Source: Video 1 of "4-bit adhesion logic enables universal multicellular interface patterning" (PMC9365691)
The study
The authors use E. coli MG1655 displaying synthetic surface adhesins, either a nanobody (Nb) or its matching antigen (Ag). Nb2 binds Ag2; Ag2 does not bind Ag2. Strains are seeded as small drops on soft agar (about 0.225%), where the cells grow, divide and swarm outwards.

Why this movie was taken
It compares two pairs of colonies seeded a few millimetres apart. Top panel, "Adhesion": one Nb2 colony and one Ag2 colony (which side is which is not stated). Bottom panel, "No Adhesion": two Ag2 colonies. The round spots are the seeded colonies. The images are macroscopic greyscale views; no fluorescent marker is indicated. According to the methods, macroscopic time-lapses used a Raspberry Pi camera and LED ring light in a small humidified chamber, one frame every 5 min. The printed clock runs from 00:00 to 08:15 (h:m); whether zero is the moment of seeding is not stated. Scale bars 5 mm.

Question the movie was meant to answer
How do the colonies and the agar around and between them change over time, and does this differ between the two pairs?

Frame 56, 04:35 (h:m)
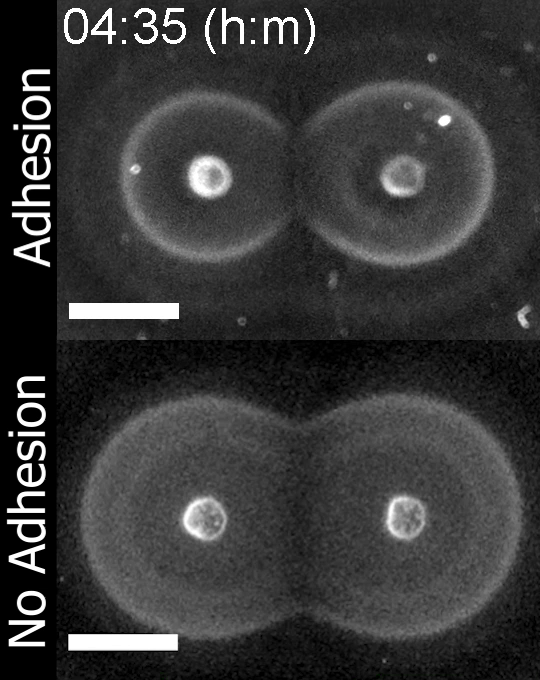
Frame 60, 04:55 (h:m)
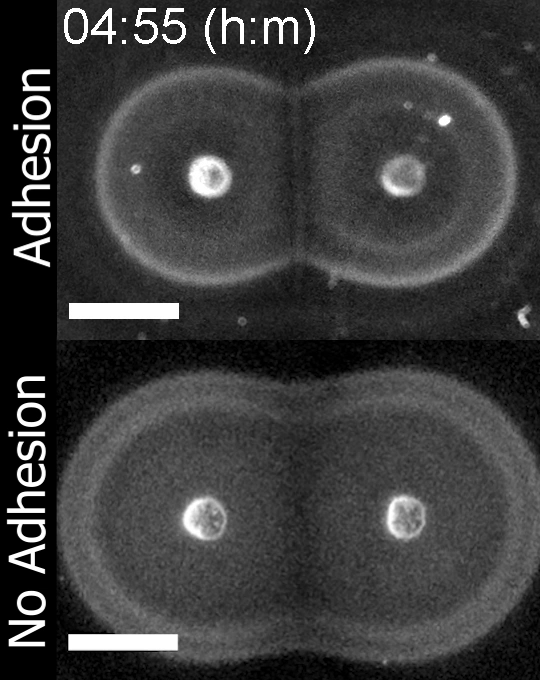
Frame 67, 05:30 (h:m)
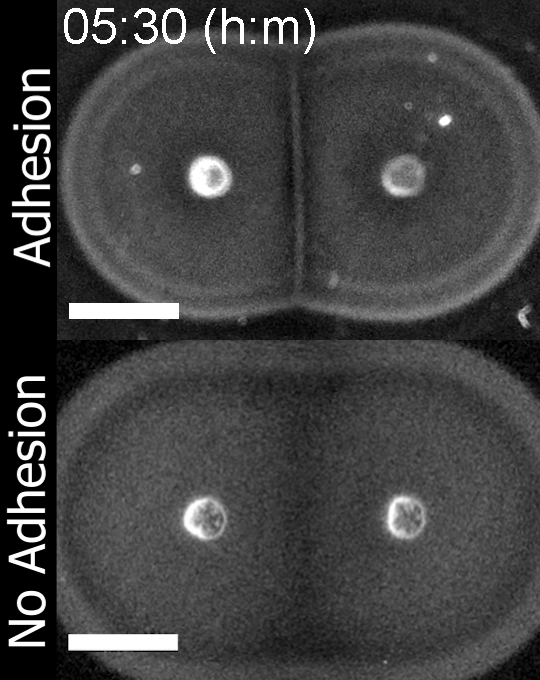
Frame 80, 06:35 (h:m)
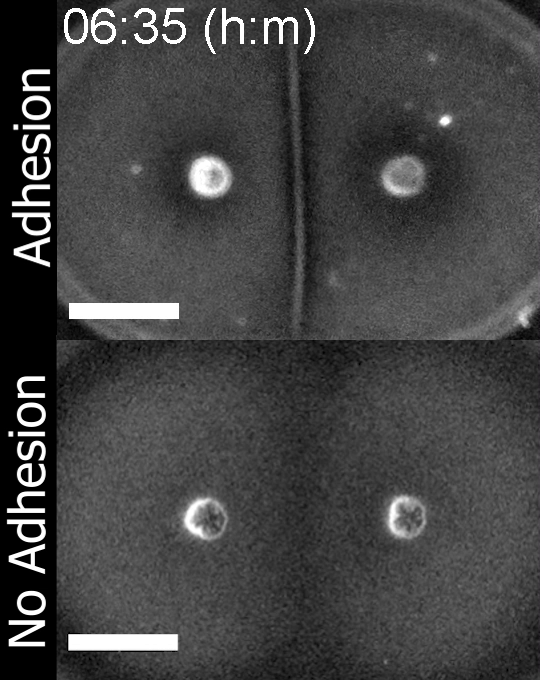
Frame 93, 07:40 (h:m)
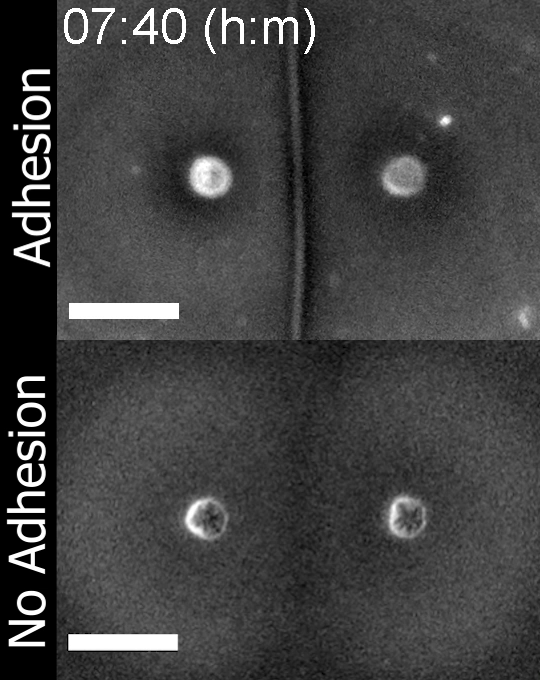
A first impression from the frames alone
A narrow, stationary dense line forms only where adhesin partners meet, then stops growing. Seen: a dark seam resolves into a dense line flanked by two dark strips from about 04:40. The line strengthens to about 06:15, then holds its place, its width of about 0.3 mm and its contrast until 08:15, while the control never forms a midline. Inference: crosslinked cells are held in the gel, and accumulation limits itself, because the dark strips separate the line from the populations that could feed it, or because motile cells and nutrients run out. A fixed width despite cells on both sides is what makes this worth a second look: binding alone might be expected to thicken the line as long as swimmers arrive.

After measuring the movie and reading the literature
Sticky-cell border fills, then stays put
In this one movie, where two E. coli swarms carrying matching sticky proteins meet, a thin dense line fills in over about 70-100 minutes and then holds its place and width; the source paper already reports the line and attributes steady borders to cells no longer swimming, a cause the movie cannot test.

What ends the filling cannot be tested here: the movie shows neither cell arrival, nor motility, nor nutrient. One test came out mixed. Timing by local contact age holds over all 16 bands of the line (slope 0.95) and in the lower nine, but in the upper seven, where contact times differ by only four frames, the 90% time shows no positive relation.

What is seen is clear. When swarms carrying matching adhesins meet, a dense line grows inside the seam, standing about 44 grey levels above its flanks. The one non-matching pair gives nothing beyond what shifted positions give. The line rises from about 04:35 to 06:05, then holds. Its width is about 0.37-0.40 mm rather than 0.3, and it shifts by less than about 35 um. Contrast later falls by about 10%, with dimming on the right. The dark strips are less stable than first described: the right one keeps darkening, though lighting or display may contribute.

The behaviour recurs. Line contrast in Video 9 rises to about 4.5 by frame 46 and stays there to frame 58; in Video 2 it slows only near its end. In Video 7 all three adhesive regions become still while all three control regions keep rearranging, at each of three time lags, in one field each. This supports immobilisation by adhesion and speaks against a quick halt of all swimming, but drift, focus and set-up limit it. The authors' basic simulation has troughs, yet its line keeps brightening, so troughs alone need not stop growth.

The paper already contains the main result: a line only with complementary adhesins (five conditions, n = 3 each, Fig S11), raised density with reductions on either side, and immobile clusters acting as sinks. Its supplement says that after an interface forms the chemotactic signal vanishes and cells become non-motile, and that the model, lacking this, cannot form steady interfaces. Fig S4 simulates the line's time course with two waves. I found no experimental time course and no motility measurement.

I judge the observation real and the inference partly supported. Binding into immobile clusters is well supported; loss of mobile cells or attractant is the authors' own account; isolation by the strips remains possible (about a third). The nearest outside results, empty stripes between clonal swimming colonies (PMC5025637) and H. pylori gaps (PMC12114501), concern gaps, not an adhesive line. What is left as new is a filling curve from one line: of modest interest.

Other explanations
1. Dark strips cut the line off (first reader), 30-35%. For: strips flank the line; the adhesive field in Video 7 freezes, the control does not. Against: the model has troughs yet its line brightens 149 to 248 grey levels over frames 151-191; the right strip darkens on after the line stops.
2. Motility or nutrient loss (authors), about 50%. For: stated in Text S1.2. Against: I found no measurement of it; Video 7 control keeps moving.
3. Display saturation or background subtraction, under 10% for the line, about 30% for the late trough asymmetry. Line levels are 55-90, far below 255; the control in the same movie has no line; raw fluorescence shows peak and dips. Filtering can deepen strips; Methods do not list this movie as filtered, though the Fig 1 legend says all non-fluorescent macroscopic images were.
4. Scatter stops tracking density, about 10%; not excluded.
5. Ordinary nutrient seam: explains the wide dark seam in both panels, not the bright line.

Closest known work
PMC9365691 (source, opened): nearest. Same line, specificity, troughs, and a stated reason for steady interfaces. Left as new: only the measured filling curve and its timing after local contact, from one line. PMC5025637 (opened): clonal P. putida swimming fronts, and E. coli MG1655, halt leaving an empty stripe; like the dark seam, no adhesion, no dense line. PMC12114501 (opened): H. pylori gaps in soft agar and theories of gaps. PMC11335339 (opened by keyword): same group's adhesins; hits only in references. PMC8003972 (not opened): precipitation fronts, analogy only.

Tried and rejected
Gaussian fit before contact: meaningless. Simulated 1D curve by colour: failed on axes and legend; 2D panel used. First ridge mask included seed rings, redone. Timing from the lower 9 bands only: extended to all 16, where the upper 7 gave no positive relation for 90% height. First Video 7 correlation at one lag: repeated at three lags and six regions. Trough asymmetry as a strain effect: Fig 1b puts Ag2 on the right, the deeper side late in the movie, but Fig 2a and S11 are deeper on the Nb2 side. Late trough deepening as true depletion: right bulk dims too, not interpretable.

